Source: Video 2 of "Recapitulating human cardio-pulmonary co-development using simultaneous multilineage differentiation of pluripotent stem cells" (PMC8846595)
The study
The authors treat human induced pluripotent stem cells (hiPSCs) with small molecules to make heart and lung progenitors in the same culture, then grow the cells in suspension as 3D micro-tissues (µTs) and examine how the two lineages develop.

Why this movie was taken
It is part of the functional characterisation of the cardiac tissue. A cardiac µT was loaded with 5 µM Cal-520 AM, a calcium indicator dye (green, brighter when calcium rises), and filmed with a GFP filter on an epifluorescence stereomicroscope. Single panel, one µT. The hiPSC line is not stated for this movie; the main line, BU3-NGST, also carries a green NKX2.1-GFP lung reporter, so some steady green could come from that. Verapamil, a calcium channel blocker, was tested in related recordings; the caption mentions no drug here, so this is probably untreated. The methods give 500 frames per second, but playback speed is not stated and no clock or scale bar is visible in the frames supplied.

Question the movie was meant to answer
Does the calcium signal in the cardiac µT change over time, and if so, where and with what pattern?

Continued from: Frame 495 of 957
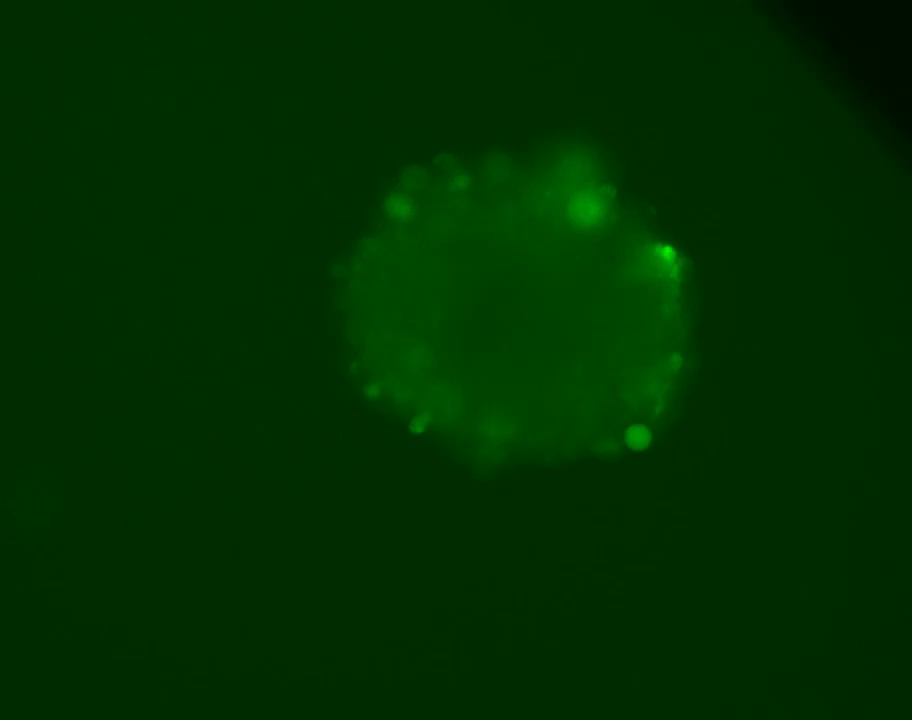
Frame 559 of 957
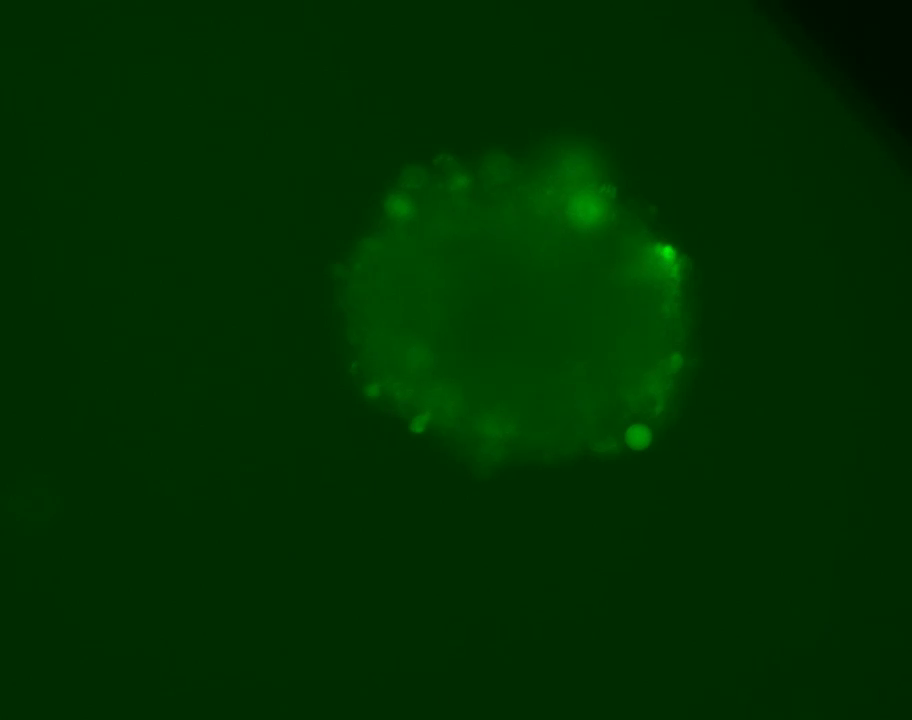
The cardiomyocytes fire and clear two more shared calcium transients, the thirteenth and fourteenth. The thirteenth rises just after frame 495, peaks near 501 and is mostly over by 509. Cal-520 signal is then low from 517 to 533, high on the left, right and lower sides together at 538, partly down at 543 and near rest by 549–559. The two beats are about 38 frames apart, so no beat is skipped. The fast rise and slower fall still suit coordinated release followed by calcium removal.

The patch beside the large rounded rim cell repeats its extra event. It falls briefly after the thirteenth beat, climbs again from about 503 to 511, and returns to rest near 533, then does not climb again after the fourteenth. The second rise starts about seven frames after the shared upstroke, as it did at 103. That shared timing suggests the beat triggers the extra release, although only on some beats. The fourteenth beat is not disturbed, so the extra release does not spread.

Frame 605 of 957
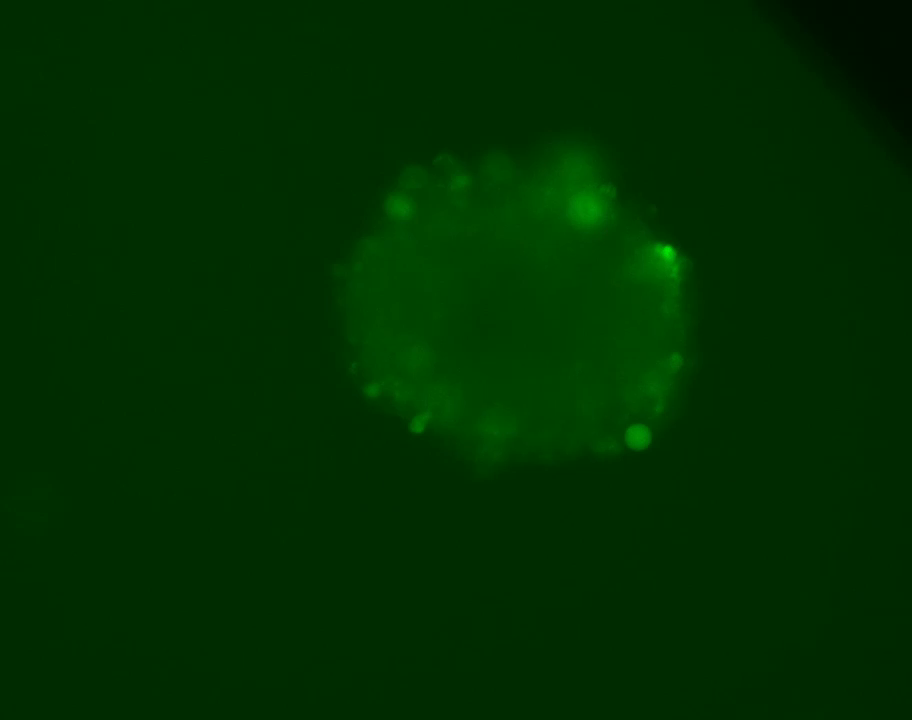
The cardiomyocytes rest, fire the fifteenth shared calcium transient, and return to rest. Cal-520 signal stays low across the bulk from frame 559 to 574, is high on both sides and along the lower tissue at 582, is nearly back down by 590 and is at rest by 597–605. From the seventh onset (254–259) to this one (574–582) is about 318 frames, or eight intervals of just under 40. The rhythm has therefore held its phase, as expected if one pacemaker region keeps driving the coupled cells.

One patch on the rim of the half that carries the brightest rim cells, but well away from them, clears late. It holds a raised shelf to about 591 and drops to rest only near 599, while the tissue around it falls at the usual speed. As in the patch on the opposite half after the twelfth beat, this is prolonged release or slow removal confined to a few cells. The glow beside the brightest rim cells keeps a constant excess throughout, and the rounded rim cells do not cycle.

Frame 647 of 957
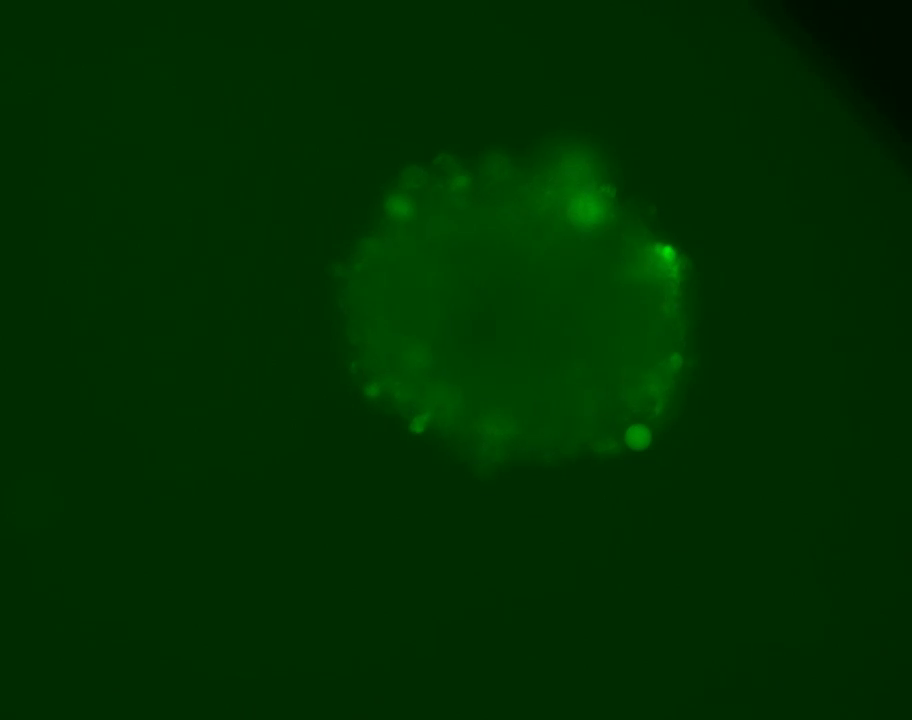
The cardiomyocytes rest, fire the sixteenth shared calcium transient, and clear it. Cal-520 signal is low at frame 612, high on the left, right and lower sides together at 619, mostly down by 626 and at rest from 633 to 647. From the seventh onset (254–259) to this one is about 356 frames, or nine intervals of just under 40, so the pacemaker activity keeps its phase. Resting signal is no higher than before the beat. Because the non-cycling rim cells are fading too, this cannot by itself prove that calcium entry and removal balance, but it shows no build-up.

The glow beside the brightest rim cells is there before the beat at 612 and from 626 to 647. It falls in parallel with its neighbours and keeps the same excess over them, so it needs no local calcium release to explain it. A little light spreading from the bright cells is enough.

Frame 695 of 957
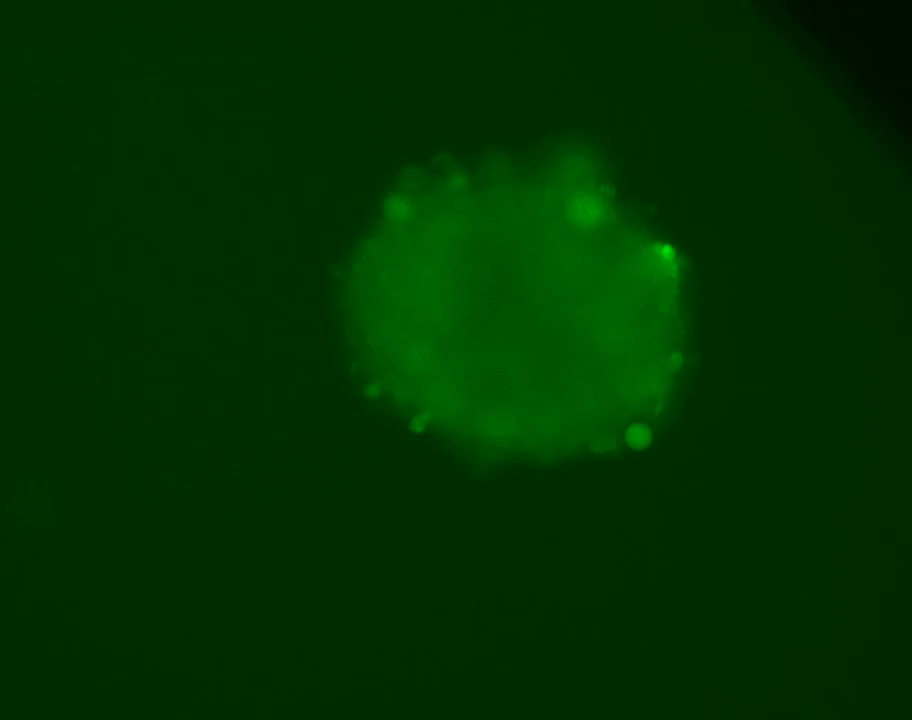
The cardiomyocytes fire and clear the seventeenth shared calcium transient, rest, and start an eighteenth. Cal-520 signal is low at frame 647, high on the left, right and lower sides together at 655, mostly down by 663 and at rest from 671 to 687, then high again across the bulk at 695. From the seventh onset (254–259), these onsets lie ten and eleven intervals later at slightly less than 40 frames, so automaticity and coupling show no sign of slowing or failing.

Beside the brightest rim cells the steady glow does not grow during rest. From 663 to 687 it declines with the surrounding tissue and then levels off, so the cells there show no delayed release after this beat. The quiet between beats is therefore shared by essentially the whole tissue, as expected when one wave of excitation resets every coupled cell.

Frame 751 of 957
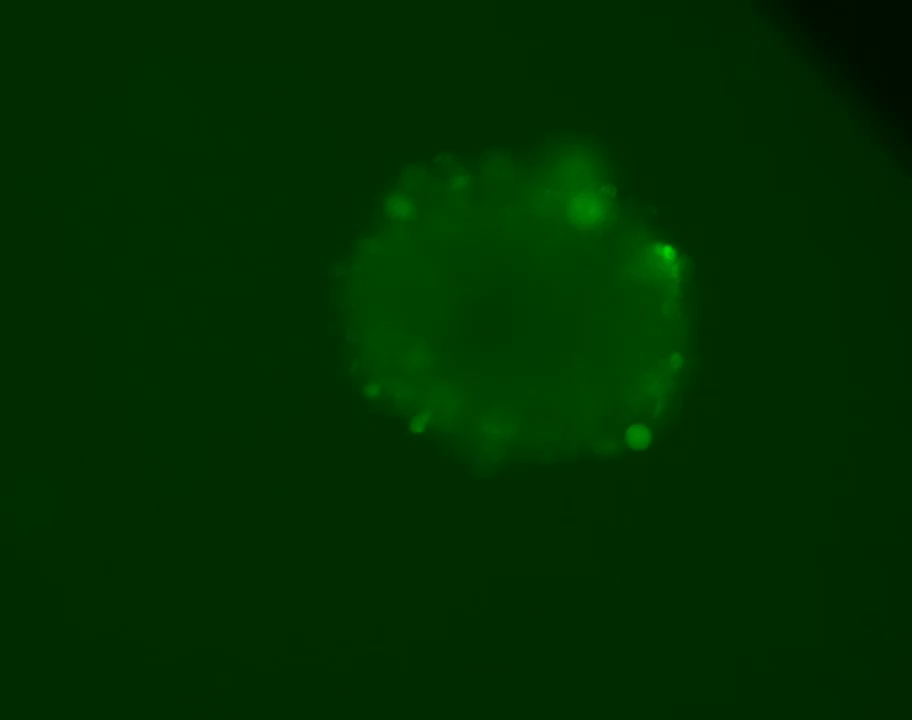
The cardiomyocytes clear their eighteenth shared calcium transient, rest, and fire and clear a nineteenth. Cal-520 signal is close to rest by frame 709 and stays low through 730. It is high on the left, right and lower sides together at 735, mostly down by 741 and near rest by 746–751. Counted from the seventh onset (254–259), this is twelve intervals averaging just over 39 frames, so the pacemaker is running slightly faster than at the start. The rise takes about six frames and the fall to a tenth of the peak about nine, so release still outpaces removal; dye unbinding may also shape the final tail.

Just inward of the brightest rim cells a small group is slightly late to clear after the eighteenth beat, level with its surroundings by about 709. It falls smoothly, which fits slow removal rather than a new release. The steady glow next to those rim cells holds through rest, and nothing there excites the bulk.

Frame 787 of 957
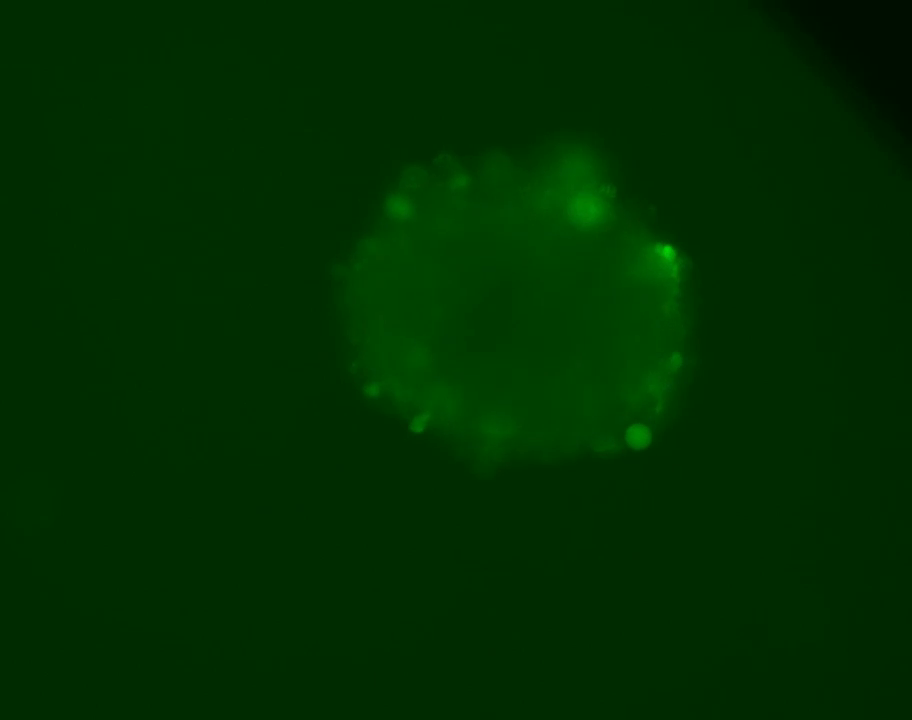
The cardiomyocytes rest, fire the twentieth shared calcium transient, and clear it. Cal-520 signal is low from frame 751 to 769, high on the left, right and lower sides together at 775, mostly down by 781 and near rest at 787. Thirteen intervals from the seventh onset (254–259) now span 510–521 frames, or 39–40 frames per beat. Such stable timing fits one dominant pacemaker region driving well-coupled cells, though its location remains hidden because no activation front is visible.

The glow beside the brightest rim cells keeps the same excess over neighbouring tissue before, during and after the beat. It seems to vanish at 775 only because the bulk rises to meet it. No separate calcium release is needed there. The other rounded rim cells do not cycle.

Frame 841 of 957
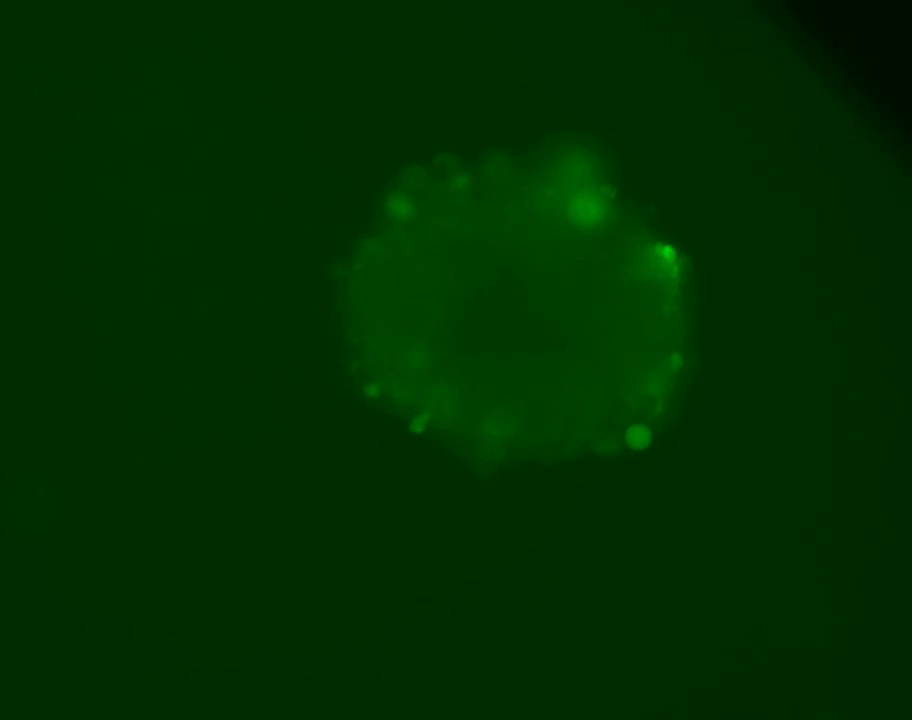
The cardiomyocytes rest, fire the twenty-first shared calcium transient, and return to rest. Cal-520 signal is low at frames 796–805, high on both sides and along the lower tissue at 814, already close to its low level by 823 and at rest through 841, before the next beat is due. Fourteen intervals from the seventh onset (254–259) now span 546–560 frames, so the rhythm runs at about 39 frames per beat.

The tissue's resting signal is now about half of what it was in the first frames, and the transients are also dimmer. A large rounded rim cell that does not cycle has faded by about as much, so this is probably bleaching or loss of dye. Relative to its own resting level the transient has not shrunk, which gives no sign of fatigue, but raw brightness cannot show how full the calcium stores are.

The glow beside the brightest rim cells only declines slowly from 823 to 841, with no late growth.

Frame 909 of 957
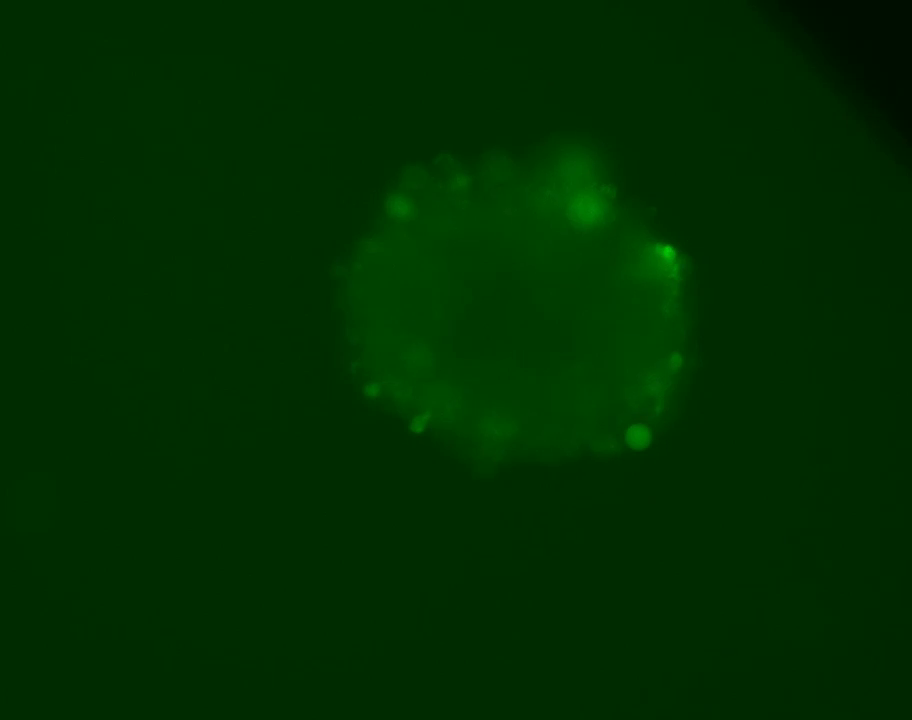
The cardiomyocytes fire two shared calcium transients, the twenty-second and twenty-third, and clear both. The twenty-second rises just after frame 845, peaks near 851 and is over by about 861. Cal-520 signal is then low from 867 to 883, high across the bulk at 888, mostly down by 893 and near rest by 899–909. Sixteen intervals from the seventh onset (254–259) average just over 39 frames, and the preserved phase suggests the pacemaker was not reset.

The patch beside the large rounded rim cell shows its third extra event. It falls briefly after the twenty-second beat, climbs again from about 855 to 863, and returns to rest near 880, with no repeat after the beat at 888. As around 103 and 503, the second rise begins seven or eight frames after the shared upstroke. A release triggered by the beat on rare cycles is therefore likelier than one on a clock of its own, though three events are few. The bulk does not follow it and beats again on time.

The glow beside the brightest rim cells shows no late growth.

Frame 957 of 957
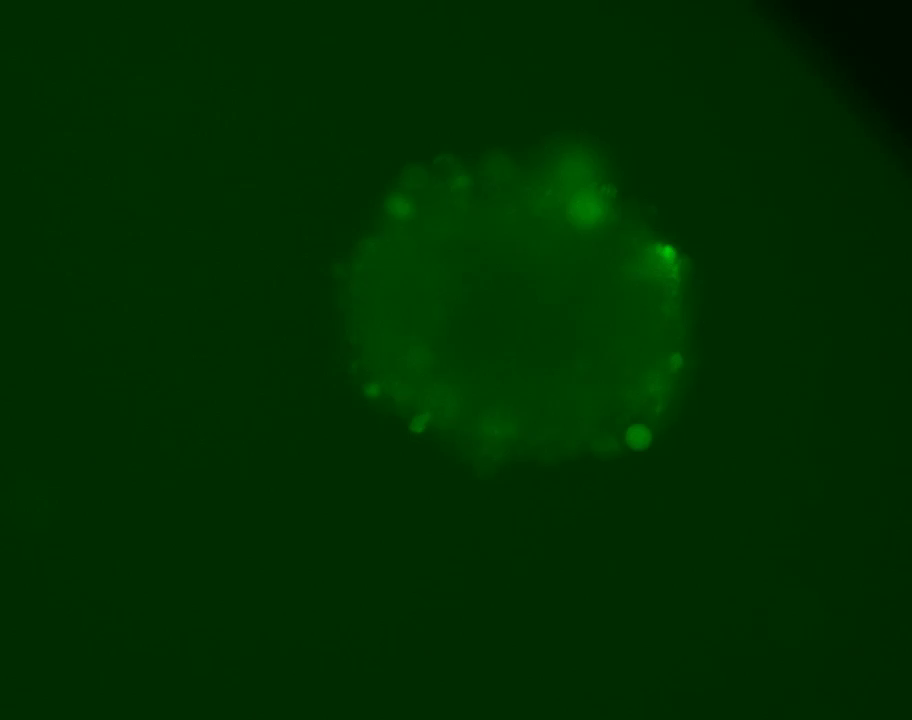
The cardiomyocytes fire and clear one last shared calcium transient, the twenty-fourth, then rest. Cal-520 signal is low at frame 917, high on both sides and along the lower tissue at 925, mostly down by 933 and at rest from 941 to 957, when the next beat is only just due. Seventeen intervals from the seventh onset (254–259) average about 39 frames, and the most recent ones are nearer 38.5, against 40–41 at the start, so the pacemaker has sped up slightly.

The rim cells still shift with this beat and return, so excitation remains linked to contraction. The glow beside the brightest rim cells stays constant through rest and shows no release of its own.

Overall, this tissue shows spontaneous calcium cycling shared across most of its width, with a small contraction on every beat, as expected of coupled, self-paced cardiomyocytes. The pacemaker site, absolute rate and contractile force remain unresolved, and most rounded rim cells stay outside the rhythm.

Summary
The cardiac micro-tissue behaves as a self-paced network of coupled cardiomyocytes. Cal-520 brightens across the left, right and lower bulk together, then falls as calcium is removed, probably by SERCA and sodium-calcium exchange. There are 24 transients, peaking from about frame 19 to 927, and none is skipped. Each rise takes four to six frames, and the fall to a tenth of the peak takes about ten. The interval shortens from about 40.7 to 38.4 frames.

The tissue contracts weakly with every transient: rim cells shift by about 0.5–1% of its width, peaking about two frames after calcium. Resting signal roughly halves over the movie, and so does that of rim cells that do not cycle. That suggests bleaching or dye loss, so raw brightness cannot show how full the calcium stores are. The transient relative to its resting level does not shrink. The glow beside the brightest rim cells is constant through the beats, and is probably light spreading from those cells. The pacemaker site stays unknown.

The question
Yes, the calcium signal changes over time, and the movie shows this clearly. The tissue repeats a brief, shared transient about every 38–41 frames. Frames 1 and 957 show rest, and frames 219, 457 and 695 show raised calcium across the bulk.

The answer to "where" is partial. Most of the bulk takes part, the centre looks dimmer, and most bright rim cells do not follow the rhythm. Out-of-focus light hides how much the deep cells contribute. The left and right halves rise within about 0.1 frame of each other and the lower part about 0.2 frame later, so no activation front is resolved. With no clock, the rate in beats per minute cannot be given. Verapamil sensitivity is not tested here.

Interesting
1. A cell or small group beside the large rounded rim cell makes an extra calcium rise after the third, thirteenth and twenty-second beats (from about frames 103, 503 and 855). Each begins seven to eight frames after the shared upstroke, lasts about 25–30 frames and does not excite the bulk. Late release from overloaded stores in a weakly coupled cardiomyocyte is possible, as is a non-muscle cell. I am sure of the event, not its cause. Elsewhere on the rim, patches sometimes clear late without a second rise (463–490, 579–599). Confocal calcium imaging with ryanodine, then connexin-43 and troponin staining, would test this.

2. The beat interval shortens by roughly 6%. The trend is clear, its cause is not. Warming is one candidate, since hiPSC-derived cardiomyocytes beat faster when warmer (PMC10098744); light stress is another. Timed recordings at fixed temperature and lower light would test it, with ivabradine to probe HCN current.

3. One rim cell, across the tissue from the brightest ones, brightens by about 10% between frames 335 and 415 while the other rim cells fade, mostly in steps after the ninth and tenth beats. Calcium overload in a stressed cell is possible, but so is a shift in its position or focus. A viability dye and a ratiometric calcium indicator would separate these.

